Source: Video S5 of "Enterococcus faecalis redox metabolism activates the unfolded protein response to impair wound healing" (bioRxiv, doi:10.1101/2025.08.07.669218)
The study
The authors ask how the bacterium E. faecalis, already known to release reactive oxygen species, affects host cell stress responses and the movement of skin cells in wounds. They use mouse wounds and cultured cells.

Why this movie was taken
It is the uninfected part of a scratch wound test of hydrogen peroxide (H2O2) and catalase, an enzyme that breaks H2O2 down. Confluent layers of HaCaT human keratinocytes were scratched with a P200 pipette tip and filmed in brightfield (10x objective, 37°C, 5% CO2). There is no fluorescent marker; coloured text only names the treatments. Four panels, each labelled on its right: Media (top left), H2O2 (top right), Catalase (bottom left), H2O2 + Catalase (bottom right). Usual doses were 250 µM H2O2 and 100 units/ml catalase. Images were acquired every 30 min for up to 45 h; the span shown in this file is not stated, and no clock or scale bar is visible in the first and last frames.

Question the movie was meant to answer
How does the scratched area change over time in each of the four conditions, and do the conditions differ?

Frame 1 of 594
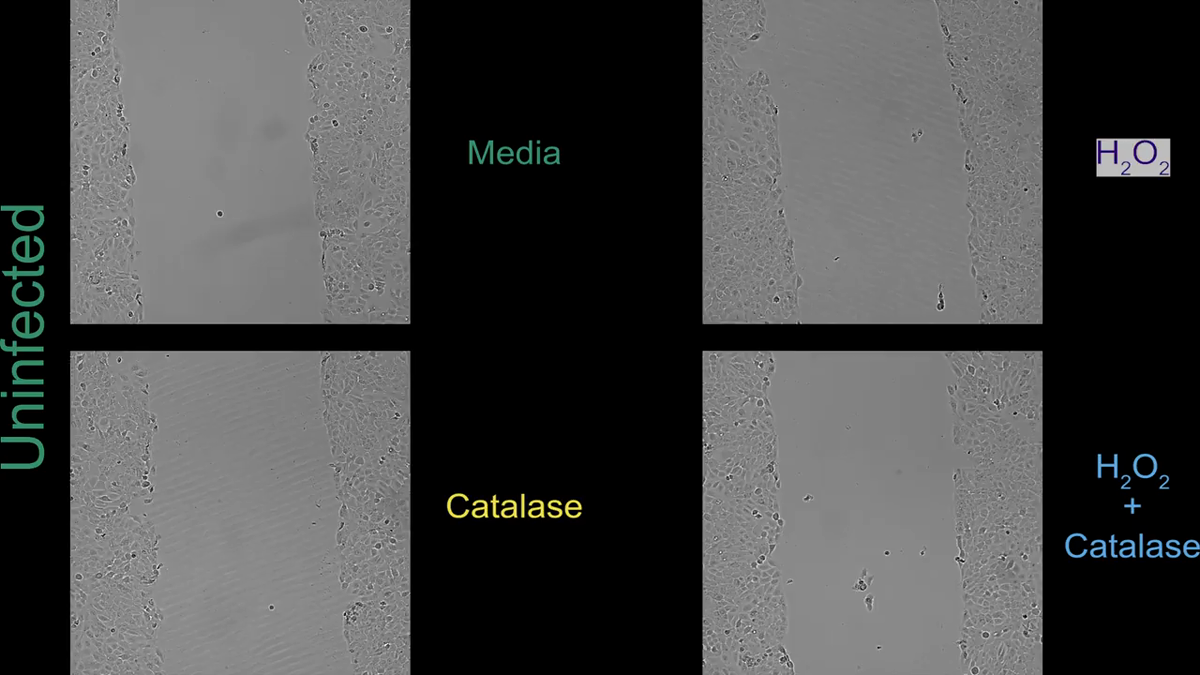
Each panel holds a confluent sheet of HaCaT keratinocytes, a human epidermal line, that has just lost a strip of cells to a pipette tip. Keratinocytes in an intact sheet are held by cadherin junctions and anchored to the substrate by integrins. In other scratch assays, losing neighbours frees the margin cells to extend lamellipodia, and the sheet follows as a connected group, with migration usually contributing more than division at first. H2O2 can act either way: low, local amounts are known to serve as a wound signal, whereas a sustained excess oxidises protein thiols, triggers stress responses and can stall or kill cells. Catalase alone tests whether removing peroxide, including what the cells make themselves, matters; catalase with H2O2 tests whether peroxide itself causes any effect.

All four sheets are still at the starting point. Tightly packed polygonal cells flank a bare gap of similar width in every panel, a little over half the field, so later differences should not simply reflect wound size. The margins are fairly straight, with rounded, refractile cells probably damaged by the tip, and a few loose cells or clumps remain in the gaps. No broad lamellipodia are evident, and H2O2-treated cells do not yet look different from the controls.

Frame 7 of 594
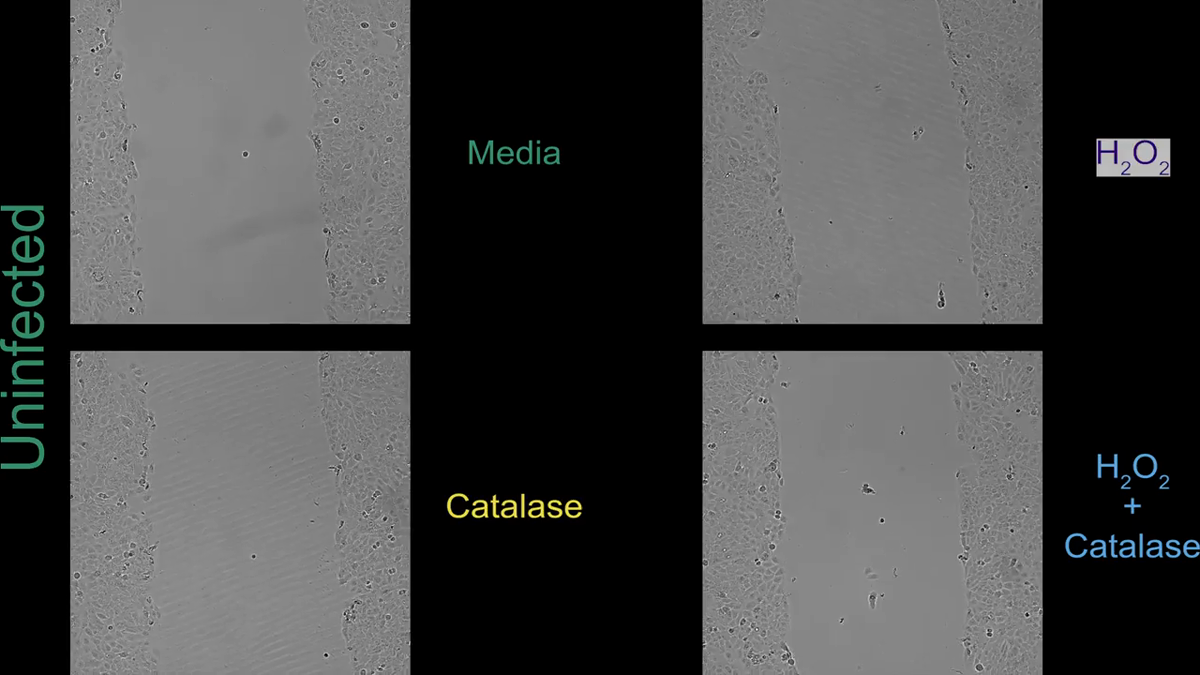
None of the four keratinocyte sheets has begun to close its wound. The margins in Media, H2O2, Catalase and H2O2 + Catalase keep nearly the same outline, and the gaps stay about as wide as at the start. The margin cells are probably still in the lag common to scratch assays, when they clear damage, rebuild actin at the free edge and form new integrin adhesions before they can pull forward. The cells show only one new acquisition since the start, so about 30 min, too short for much advance.

Most cells and clumps in the gaps have shifted or disappeared, and others have appeared; they are rounded and unspread, so they are probably detached cells carried by the medium. In H2O2 + Catalase, however, the clump that lay in the gap has moved off and leaves two faint, flat bodies behind beside an elongated one. These are probably keratinocytes the tip failed to remove, still attached and spread. In Media, rounded cells within the sheet also differ between frames; they could be dividing, dying or resting loosely on top. H2O2 has caused no obvious retraction or mass detachment, but a slower effect on migration remains possible.

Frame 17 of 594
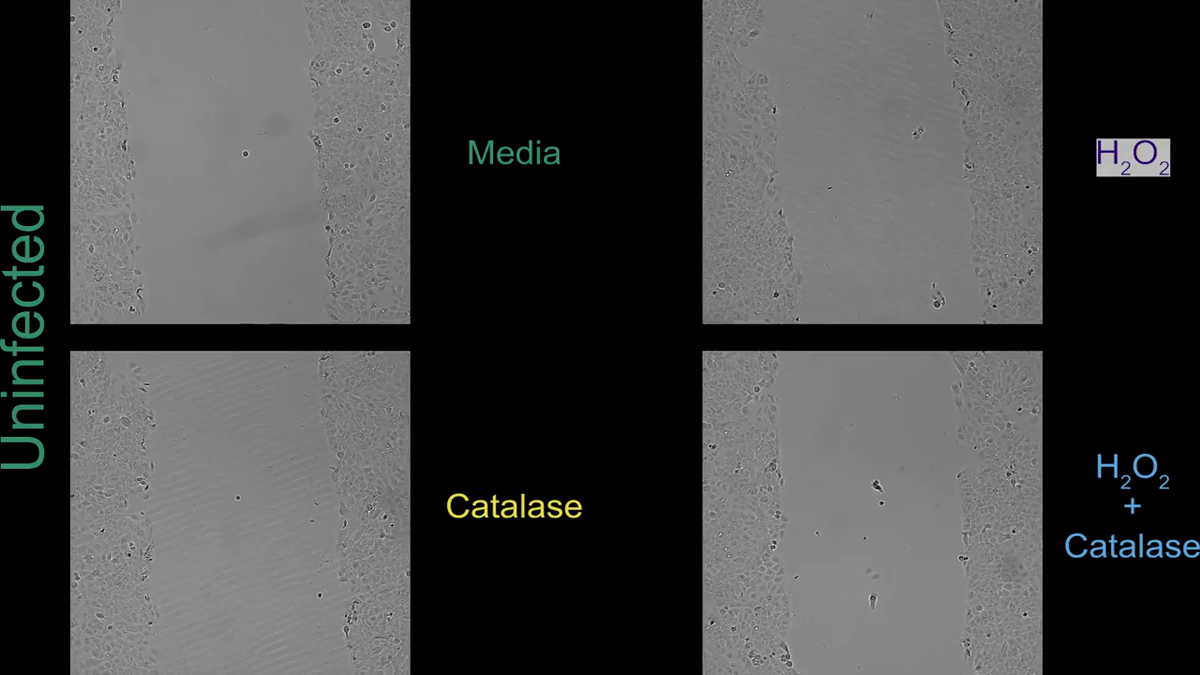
The keratinocytes are still in the lag before migration in all four conditions. The free edges keep almost the same outline, with any advance too small to separate from frame-to-frame variation, and no broad lamellipodia or leader cells stand out. The cells have been imaged twice more since the start, so at one image per 30 min only about an hour has passed. Margin cells are probably still reorganising actin and adhesions, which brightfield at this magnification would not resolve.

The H2O2-treated sheet remains flat and continuous, without widespread rounding or retraction, so peroxide has not caused rapid detachment. That does not exclude oxidative stress inside the cells or a later effect on movement. Within the Media sheet, a close pair of small rounded cells has appeared behind the margin, possibly daughters of a division, though loose or dying cells could look the same. Clumps in the H2O2 and H2O2 + Catalase gaps change shape or shift without spreading, which fits poorly attached cells rather than migrants.

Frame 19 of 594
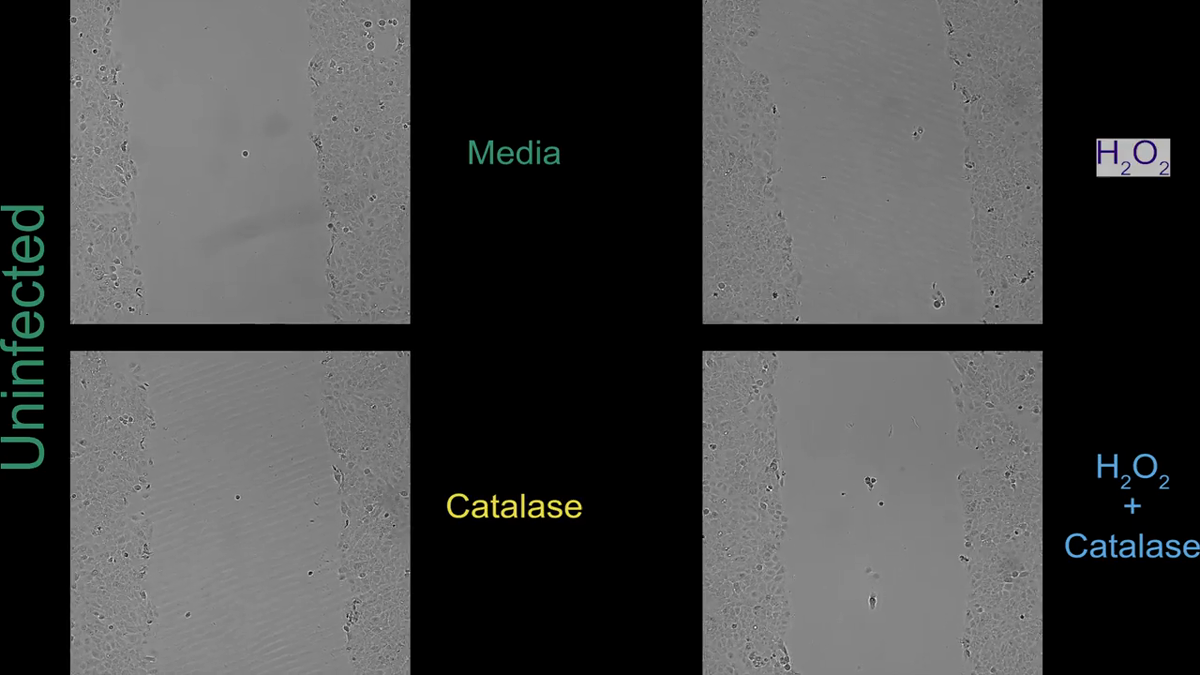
The keratinocyte sheets remain in the pre-migratory lag, and the four conditions still cannot be told apart. Margin cells in every panel hold the same outline, including the small notches and projections in the H2O2 + Catalase edge, with no measurable advance or retraction. The interval probably covers no more than one 30 min acquisition step, so slow edge movement would be hard to detect, and equal gap widths say little yet about any effect of peroxide or catalase.

The only clear change is among loose cells. In the H2O2 + Catalase gap, a compact clump rearranges into a small cluster of rounded cells, while its rounded neighbour and the elongated body farther along the gap stay almost in place. The cluster's cells do not flatten or extend protrusions, so they are probably weakly attached scratch debris turning in the medium rather than cells colonising the wound. Small rounded bodies also come and go in the Catalase gap, which fits drifting.

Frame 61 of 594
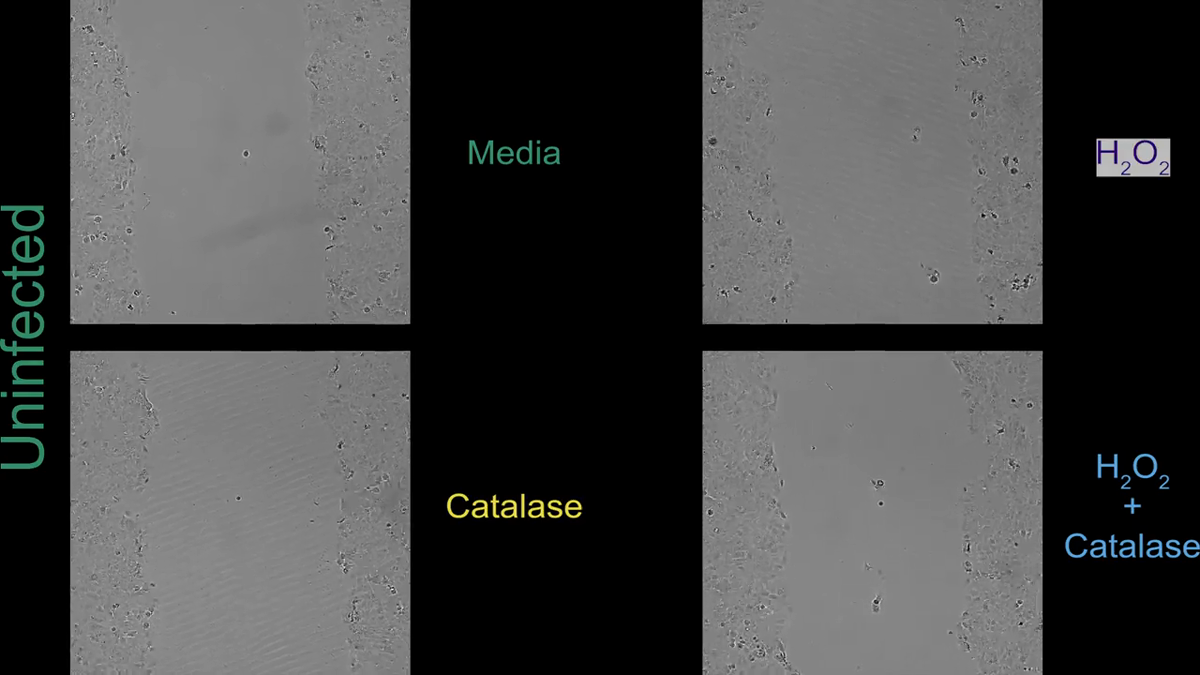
Peroxide is now injuring the keratinocytes while no wound has started to close. In the H2O2 sheet, cells that were flat round up where they sit, and some break into clusters of small beads that condense into dark bodies. Dark rounded bodies there have about doubled since the last note, mostly on one side, where a small group behind the margin has grown into a larger aggregate; their number has hardly changed in the other three sheets. This looks like cells dying or losing adhesion rather than debris settling, although no marker identifies death. In other HaCaT cultures at higher doses, peroxide is used up within about 3 h, yet cells continue to show apoptosis afterwards (PMC12839278).

The free edges show no consistent advance about 5 h after filming began, at one image per 30 min. The H2O2 margin on the side with the aggregate has slipped back by roughly half a cell width, leaving that gap slightly wider than at the start. The cobblestone pattern has faded equally in all four sheets while loose bodies stay sharp, so a focus shift or image smoothing is likelier than a change in cell shape. The main clumps in the H2O2 + Catalase gap change shape yet stay nearly in place, suggesting they are attached.

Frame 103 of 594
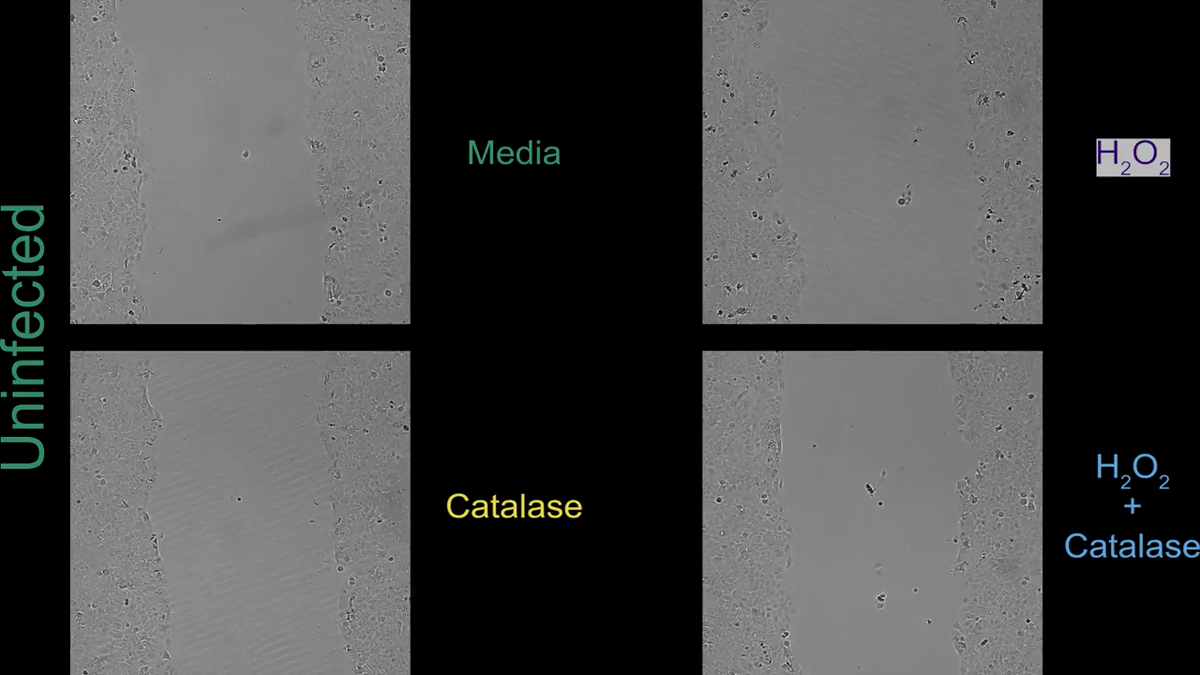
The keratinocyte sheets start to move, and the H2O2 sheet is already behind. In Media, Catalase and H2O2 + Catalase, margin cells creep forward while still joined to the cells behind them, by up to about half a cell width per edge, and each gap is now a few per cent narrower than at the start. In Media, one edge has gained a smooth, gently bulging front. The smooth, continuous fronts suggest broad lamellipodia pulling on cells linked by cadherin junctions, rather than single cells escaping. At one image per 30 min, this is about 8.5 h after filming began.

The H2O2 sheet edges forward in part on one side, so its margin cells are not paralysed, but its opposite edge has slipped back and not recovered, and its gap is still about as wide as at the start or slightly wider. Dark rounded bodies have increased there by nearly half again and now lie on both sides, while the other sheets show far fewer. Cell injury therefore precedes the delay in movement. In Media, bright rounded cells come and go within the sheet; some may be dividing, but no division can be followed.

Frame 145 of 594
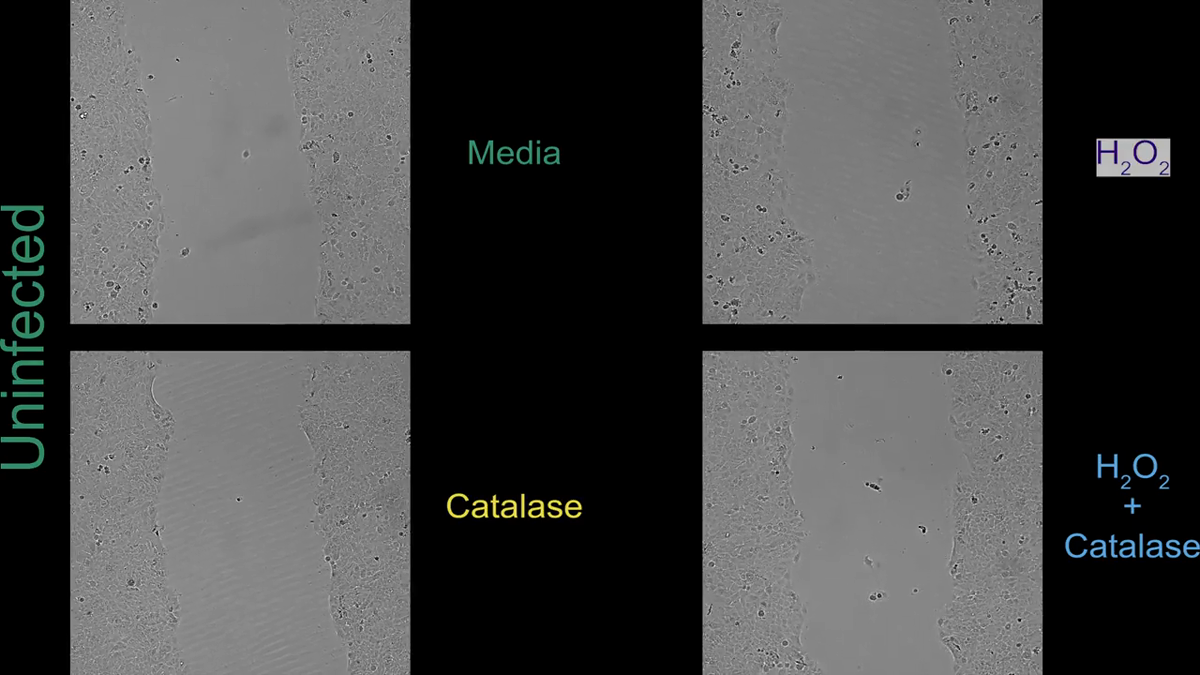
The keratinocytes have moved from tentative creeping to sustained collective migration, and every sheet now advances into its wound. In about 3.5 h, Media, Catalase and H2O2 + Catalase each narrow their gaps by roughly an eighth. The fronts stay unbroken, so margin cells are probably pulling with lamellipodia while cadherin junctions transmit the load rearward.

Advance is becoming uneven along each front. In Catalase, a smooth, bright concave arc has sharpened between cells that push farther forward, and similar arcs mark the H2O2 and H2O2 + Catalase margins. In other epithelia, such arcs can hold a contractile actomyosin cable; here, thickened or curled edges are equally possible.

The H2O2 sheet also advances, but later and somewhat more slowly, losing nearer a tenth. About 12 h after filming began, its gap keeps about 95% of its early width, against 82 to 86% in the others. Rounded cells have become a little more conspicuous in part of the Media sheet, so they are not exclusive to peroxide, but the H2O2 sheet carries more than twice as many and is still gaining them.

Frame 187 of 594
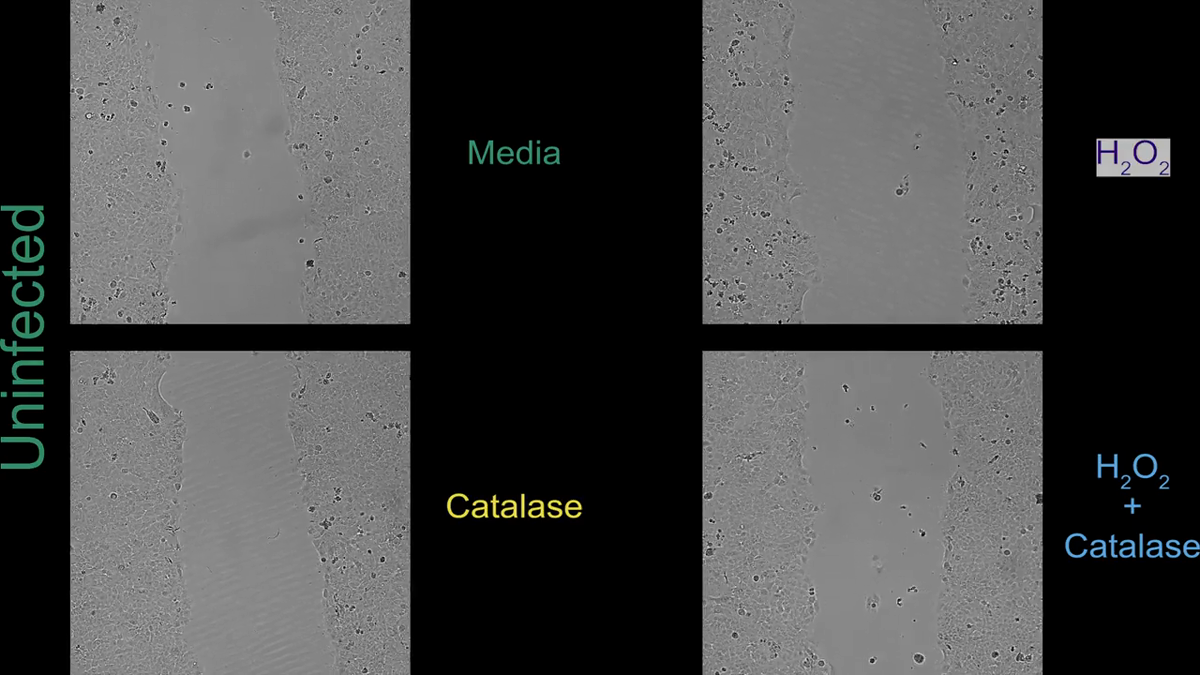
The lag of the H2O2 sheet widens, and catalase largely prevents it. Over about 3.5 h, Media and Catalase lose nearly a fifth of their gaps and H2O2 + Catalase about a seventh, whereas the H2O2 gap loses only about a fourteenth, its fronts moving at about half the speed of the others. About 15.5 h after filming began, the H2O2 gap keeps nearly 90% of its early width, against about 70% elsewhere. Because the sheet given both peroxide and catalase moves like the controls, peroxide itself is the likely cause.

Dark rounded cells and clumps keep accumulating in the H2O2 sheet, which carries about twice as many as any other, with cells probably dying or losing adhesion. They also begin to increase in Media, Catalase and H2O2 + Catalase by similar numbers, so some shedding of cells accompanies ageing or crowding of any sheet. Surviving H2O2 margin cells may be slowed by oxidised actin or adhesion proteins, or by fewer healthy neighbours. Loose bodies are also scattered through the H2O2 + Catalase gap, yet its fronts advance, so debris in the gap alone does not explain slowing.

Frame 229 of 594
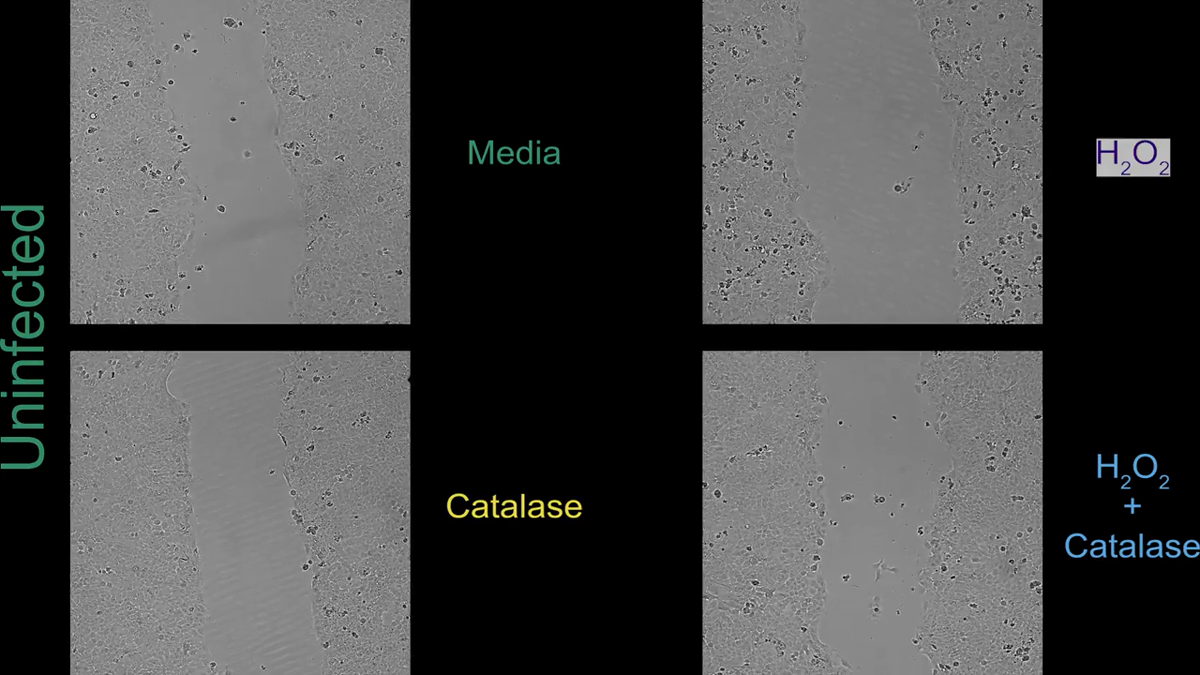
The keratinocytes keep closing the wound as connected sheets, and the H2O2-treated cells speed up without catching up. Over about 3.5 h, the Media, Catalase and H2O2 + Catalase gaps each lose about a fifth of their remaining width, whereas the H2O2 gap loses about a ninth and stays the widest. Its fronts now move at roughly three quarters of the others' speed, up from about half, which fits a delay and slowing rather than a lasting block.

In the H2O2 sheet, flat cells at the margin move ahead of the rounded bodies crowded behind them, and a concave stretch of one front partly fills in. Surviving cells can evidently still build protrusions and adhesions, probably as they repair oxidative damage after the peroxide has decayed.

With catalase added, closure keeps pace with Media, further supporting peroxide as the cause. In that gap, the stranded flat cells appear to divide: over successive images they round up, become doublets and re-spread as a branched group of about four thin cells. Keratinocytes in the wound can therefore still proliferate as well as migrate when catalase removes the peroxide.

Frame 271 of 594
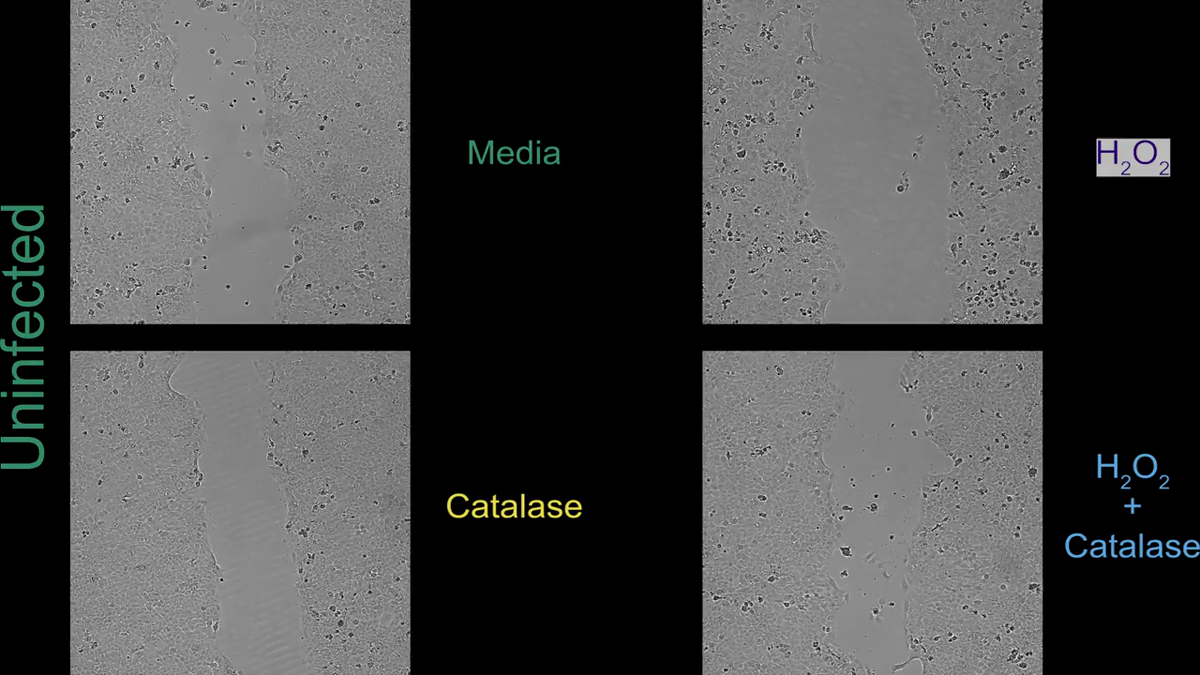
The keratinocytes keep advancing as connected sheets, and peroxide still slows them without stopping them. Media, Catalase and H2O2 + Catalase each lose somewhat more than a quarter of their remaining gap, about 22.5 h after filming began, and H2O2 only about an eighth. Measured as speed, the H2O2 fronts move at about two thirds of the others' pace. The H2O2 sheet has therefore not caught up, so oxidative injury or its after-effects probably outlast the initial dose. Its flat margin cells push farther ahead of the rounded bodies, which keep accumulating, most of all on one side.

Some stretches stall while their neighbours advance. In H2O2 + Catalase this deepens a concave bay, and the smooth arc in Catalase barely moves. Curled edges or poor local traction could hold them back. A contractile cable is not excluded, because HaCaT cells close a small non-adhesive gap with actin cables only slowly and largely fail to close a wider one (PMC4309897).

The branched group in the H2O2 + Catalase gap separates into several thin, flat cells that stay attached and shift slightly, as expected of daughters crawling apart. Rounded bodies also increase in Media, so they are not specific to peroxide, though H2O2 still has about twice as many.

